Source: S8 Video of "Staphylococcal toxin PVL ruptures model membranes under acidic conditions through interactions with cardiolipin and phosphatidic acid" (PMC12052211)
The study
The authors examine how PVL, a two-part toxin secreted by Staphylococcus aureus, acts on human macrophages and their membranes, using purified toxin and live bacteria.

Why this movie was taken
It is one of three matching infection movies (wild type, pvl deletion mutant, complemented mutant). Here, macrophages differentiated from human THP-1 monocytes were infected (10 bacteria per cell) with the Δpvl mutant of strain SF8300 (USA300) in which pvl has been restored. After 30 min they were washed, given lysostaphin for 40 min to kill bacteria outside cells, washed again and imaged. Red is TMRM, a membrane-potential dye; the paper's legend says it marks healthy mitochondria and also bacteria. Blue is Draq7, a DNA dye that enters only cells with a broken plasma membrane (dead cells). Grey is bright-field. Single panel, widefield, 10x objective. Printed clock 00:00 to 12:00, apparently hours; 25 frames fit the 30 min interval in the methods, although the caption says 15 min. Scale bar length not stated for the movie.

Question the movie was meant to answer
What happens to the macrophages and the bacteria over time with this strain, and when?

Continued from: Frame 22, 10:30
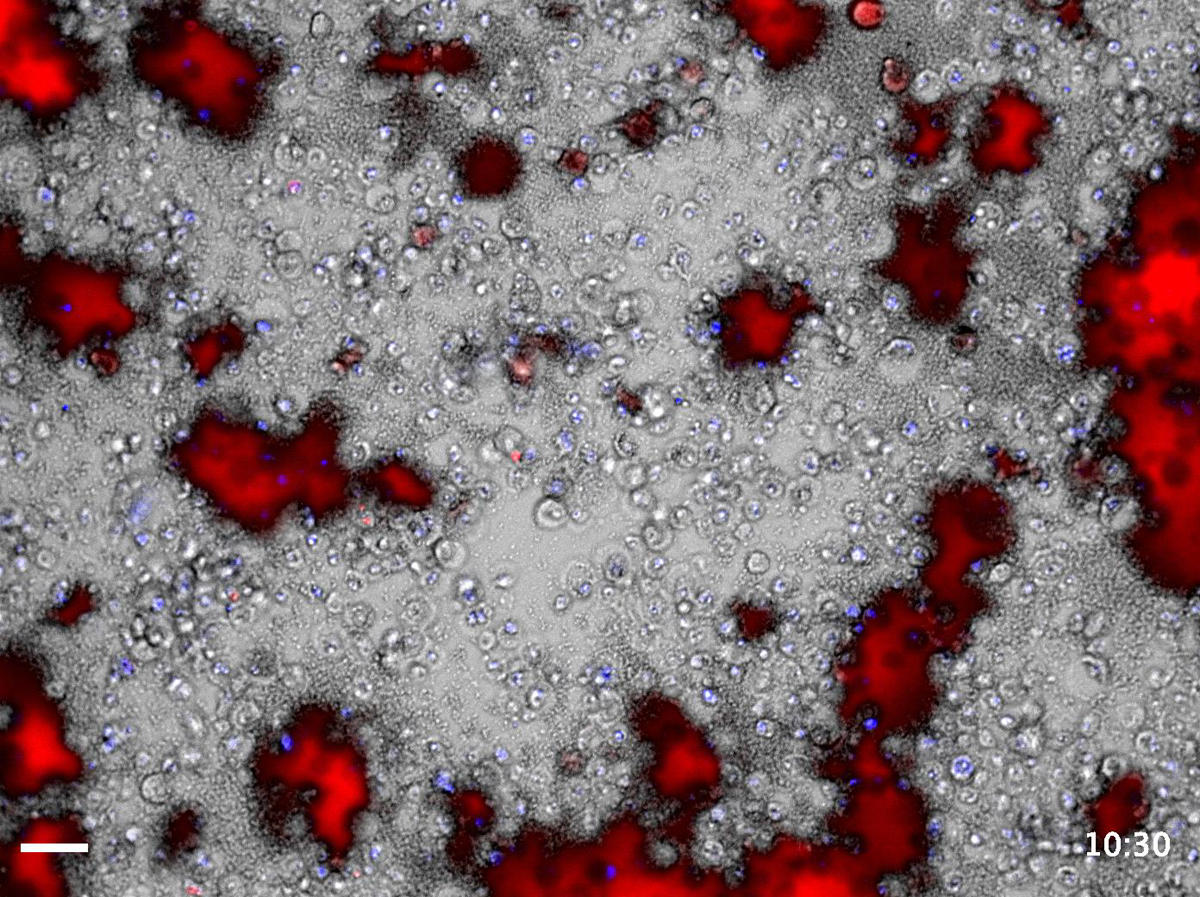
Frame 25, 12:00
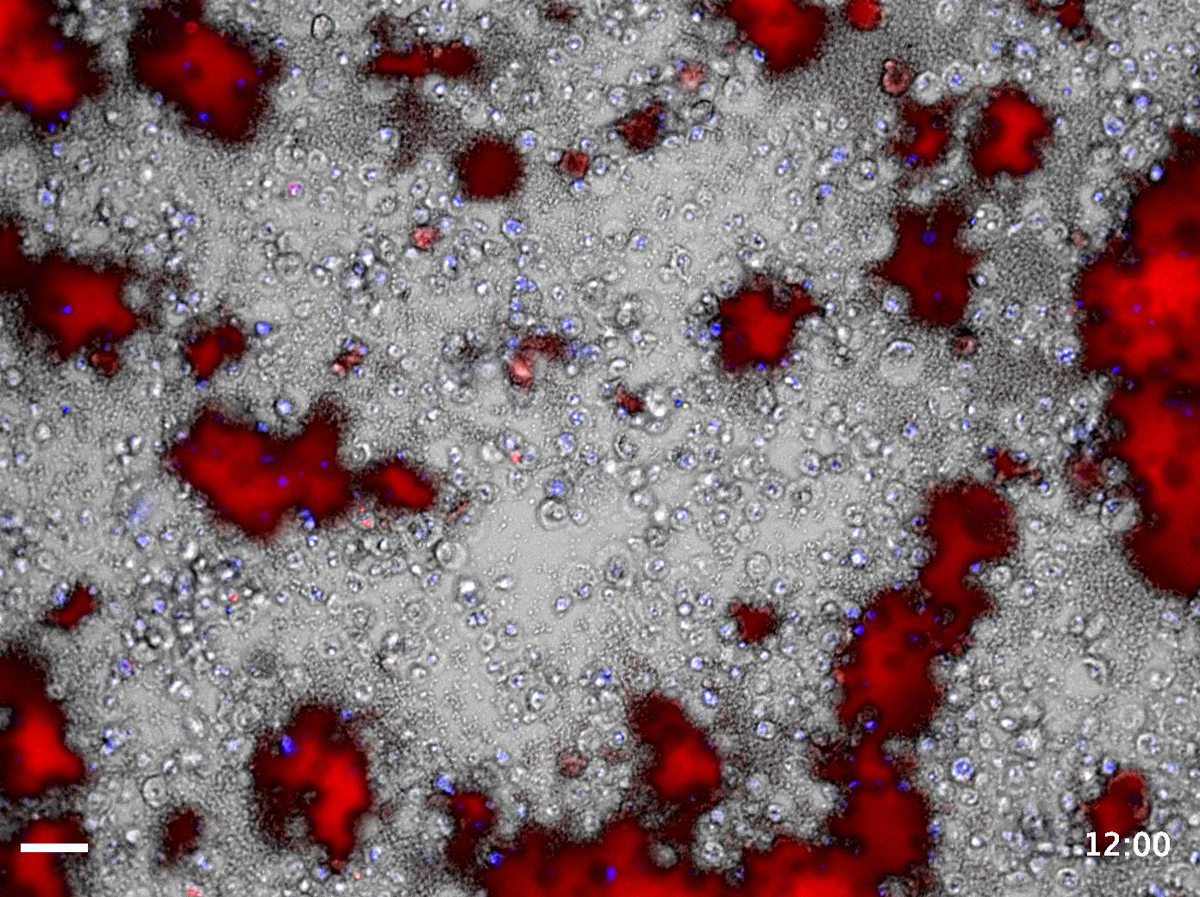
*S. aureus* remains at its plateau to the end, with colony outlines almost unchanged and the last clear gap still only thinly covered. This third nearly static interval strengthens the case for limited nutrients or oxygen, though upward growth remains hidden.

Colony TMRM keeps drifting down until 11:30, in bright cores and, less, in dim colonies, in line with bacteria slowly losing membrane potential, bleaching or dye loss. At 12:00 nearly all colonies brighten together in one step, as do many Draq7 spots; so sudden and general a rise is more likely an imaging change than re-energised bacteria. Either way, many colony bacteria probably still keep a membrane potential.

The last bright, round TMRM-positive cell changes abruptly between 11:00 and 11:30: its refractile body turns optically dark like a colony, while TMRM stays inside and no Draq7 appears. It may now be packed with bacteria, or simply be collapsing. One round Draq7 spot appears within a colony from 11:00 and strengthens, probably DNA of a buried macrophage newly reached by dye. The ghosts otherwise stay put.

Overall, macrophage death rose from the first half hour and swept the field by 06:00, bacterial outgrowth became evident by about 03:00, colonies stopped spreading by about 07:00, and the lawn thickened little after 07:30. Assigning that timing to PVL requires the matching wild-type and deletion movies.

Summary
Macrophages engulf *S. aureus* to destroy it, but here some bacteria survived, and the host population died while bacteria grew out. At 00:00 most macrophages excluded Draq7 and many held TMRM. Draq7-stained nuclei rose steadily from the first half hour and had doubled by 01:30, in patches, with some cells swelling as expected for lytic death. By 03:00 granular TMRM patches, probably energised bacteria, were growing in and around dead cells, and by 04:30 about 35 microcolonies had formed, with dead cells densest beside them. Macrophage TMRM was mostly lost between 04:00 and 05:00, even far from colonies, and between 05:00 and 06:00 the remaining macrophages swelled and turned pale, which suggests diffusing toxins. Colonies stopped spreading by about 07:00, and fine grains, probably bacteria, filled most of the medium by about 07:30. After that, colonies and lawn barely expanded through 12:00, probably because nutrients or oxygen ran short. Host lysis and bacterial growth plausibly reinforced each other, lysis releasing nutrients and bacteria, and more bacteria making more toxin. The movie fits this loop but does not prove it.

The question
The macrophages die and the bacteria take over: death is under way within the first 01:30, bacterial growth is evident by 03:00, host collapse is nearly complete by 06:00, and colony spread has stopped by about 07:00. The 00:00, 03:00, 06:00 and 09:00 frames show this sequence clearly. The matching movies support a role for PVL. By 03:00 Draq7-stained nuclei had risen about four-fold here and in the wild-type movie, but less than two-fold with the Δpvl mutant; their number peaked at about 05:00 here, 06:30 with wild type and 07:30 with Δpvl. At 04:30 about 35 colonies were visible here, 13 with wild type and 3 with Δpvl. Macrophages still died with Δpvl, so PVL speeds killing but is not the only cause. Each strain is one field, and this one began with about twice as many dead cells, so bacterial load or toxin level may also differ. Intracellular bacteria are not resolved, so where growth begins is uncertain, and TMRM cannot separate mitochondria from bacteria by itself. If frames were 15 minutes apart, as the caption says, all times would halve.

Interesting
First, only about 35 foci arose among hundreds of macrophages. Few bacteria may survive to found colonies, though early fusion hides founders (moderately sure). Infecting with mixed, differently labelled strains would show whether each colony is clonal.

Second, colonies held strong TMRM while the lawn showed little. Lawn bacteria may be less energised, but thin layers also give weaker signal (low confidence). Confocal imaging with a ratiometric potential dye, plus viability counts from each, would distinguish these.

Third, Draq7-stained nuclei shrank and lost more than half their signal by 06:00, mostly between 05:00 and 05:30. The shrinkage could reflect chromatin condensation, bacterial nuclease or dye depletion. Draq7 also faded after its peak in the Δpvl movie, where much of the medium stayed clear, so a dense bacterial lawn is not required (shrinkage fairly sure, cause unsure). The slight brightening at 12:00 is a single-frame step also seen in the matching movies, so it probably says nothing about DNA. Nuclease-deficient bacteria, a second DNA stain added at the end, and unscaled intensities would test this.

